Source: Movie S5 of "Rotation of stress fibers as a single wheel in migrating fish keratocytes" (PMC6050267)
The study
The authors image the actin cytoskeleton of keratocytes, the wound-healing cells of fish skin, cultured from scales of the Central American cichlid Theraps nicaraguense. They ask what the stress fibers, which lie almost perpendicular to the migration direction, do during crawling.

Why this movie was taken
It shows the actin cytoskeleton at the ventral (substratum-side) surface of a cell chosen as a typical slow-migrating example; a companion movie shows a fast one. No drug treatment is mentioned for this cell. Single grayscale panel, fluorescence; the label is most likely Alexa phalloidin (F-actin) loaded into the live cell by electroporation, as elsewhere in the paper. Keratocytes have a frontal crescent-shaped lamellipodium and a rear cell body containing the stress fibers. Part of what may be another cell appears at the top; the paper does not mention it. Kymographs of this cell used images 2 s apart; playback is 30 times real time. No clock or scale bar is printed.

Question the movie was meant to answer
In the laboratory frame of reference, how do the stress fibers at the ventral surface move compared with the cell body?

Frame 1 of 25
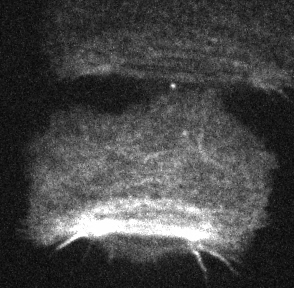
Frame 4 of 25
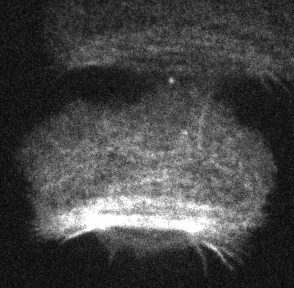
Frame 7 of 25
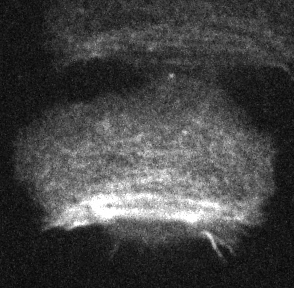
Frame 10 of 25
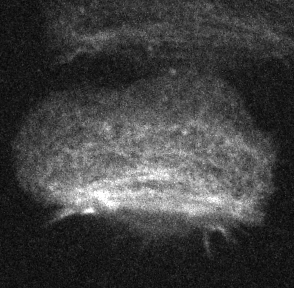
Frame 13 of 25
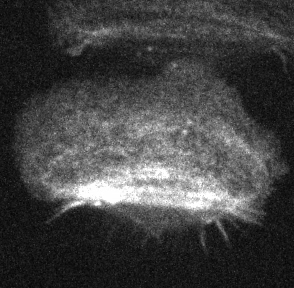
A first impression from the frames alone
The rear bundle and the arc ahead join progressively from one corner, like a zipper. Seen: in frames 1-7 a dark slit separates the main bundle from the first arc, and its closed end at the tether corner creeps toward the cell midline. Around frames 8-11 an oblique bright strand joins the two structures at that corner. The strong F-actin signal then spreads from the same corner until most of the cable is saturated by frame 16. Known: transverse actomyosin bundles can fuse by myosin-driven lateral zippering. Inference: the cable may be built by directional fusion from one adhesion corner, not by uniform packing. That would explain why fibers gain speed only when the junction reaches them, and why the two sides mature at different times. The notes record packing and brightening from one corner but not a travelling junction. Saturation could hide fibers that only overlap.

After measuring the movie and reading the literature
Rear actin cables draw together, probably not zipped
In one slow fish skin cell, the rear actin cable and the cable ahead draw together along their whole length, touching first on the left because they start closest there, so the apparent "zipper" needs no travelling junction.

A fish keratocyte carries transverse actin cables across its rear. In this slow cell a dark slit separates the rearmost bundle from the arc ahead, and the first reader proposed that the two are zipped together from the left tether corner. The decisive tests, cutting that corner and imaging myosin in unsaturated data, cannot be run here. This is one event in one cell.

The picture is partly right. The slit's closed end creeps from x=94 to about 107 in frames 1-10, some 18 s at the stated 2 s interval, and jumps about 8 px at frame 11. Contact also runs roughly from left to right: the cables come within 9.5 px at frames 9-10 on the left and frames 12-14 or later at most right-hand columns.

That order does not need a zipper. A zipper should leave the cables apart until the junction arrives. Instead separation falls in 14 of 14 columns from the start, at 0.9-1.6 px per frame, and no faster beside the junction over frames 1-10. The left simply begins closer, 16-20 px against 22-25 px. Closure follows because the rear advances faster than the arc. The paper's central kymograph, Fig. 3D, already shows the two converging.

The corner also travels. Patches wholly left of the tip shift inward 17-20 px, and arc patches further in by 6, 5, 4 and 1 px. Interpolated to the tip this gives about 14 px, which is what the tip moves. That is inference, since motion along fibers is hard to measure.

Brightening is not from one corner alone. The bundle dims until frame 10, then recovers. The left leads, but the right reaches the same level before the middle. Abrupt steps at frames 9/10 and 12/13 make the fine order unsafe.

Some results favour the zipper: the contact order, the tip jump, left-first brightening, and a possible late acceleration at x=105-110, with large errors. I therefore put zippering at about 15% and parallel closure of a wedge at about 70%. Whether the fibers truly fuse is unknown: a valley persists at the centre and saturation hides the rest.

In S4, S8 and S9 no one-corner junction is seen, by eye and kymograph only.

Lateral arc fusion, often beginning at connection points, is published in U2OS cells (PMC4714978), and rearward thickening of keratocyte fibers is reviewed in PMC12582641. What remains new is a contact order in one cell with an ordinary geometric explanation.

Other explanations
1. Directional zippering from the left corner. For: left-to-right contact order, tip jump, left-first brightening, possible late acceleration at x=105-110. Against: the slit closes at all 14 columns from the start, not faster beside the junction over f1-10; the corner moves as far as the tip; the right brightens before the middle. About 15%.
2. Focus, z or display change plus saturation as sole cause. For: abrupt steps at f9/10 and f12/13, reversible dimming, clipping. Against: peak separation narrows smoothly in f5-10, when saturation is lowest, and lamellipodium and neighbour do not step with the bundle. About 15%; likely contributes to the brightening.
3. Rolling fibers overlapping in projection, without fusion. For: this paper's rotation and the residual slit. A single plane cannot separate it from packing; compatible with the best explanation.

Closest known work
PMC4714978 (opened at passages), nearest: U2OS transverse arcs fuse laterally into thick ventral stress fibers during centripetal flow, often starting where arcs meet dorsal stress fibers. Same: transverse cables joining, often from a connection point. Differs: cell type, time scale, and molecular markers showing true fusion.
PMC12582641 (opened): review on the same cells; ventral fibers thicken toward the rear and thin after detaching. Same: cell type, label, rear thickening. Differs: no joining order.
PMC6050267 (source): convergence visible in Fig. 3D.
PMC7877910, PMC5705165: search openings only, not opened.
Left as new: only the left-to-right order of contact in one cell, which wedge geometry can explain.

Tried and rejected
Slit-depth thresholding alone: it switches between slits. Speck tracking for stage drift: the maximum hopped, so drift is unchecked by that route (15). Corner landmark at loose thresholds: unstable (28). Synthetic test (28): tip tracker recovers about 2 px/frame; corner tracker separates a fixed from a carried corner. Bundle x-tracking: implausible +12 px at x=160, not used (33). Claim in my first draft that closure is fastest on the far right: withdrawn, not reproduced by two-peak fits (36). Two-peak fits after f11 on the left rebound to 14-19 px, so they lose the pair there (36). S4 peak-spacing: no trackable slit (36).

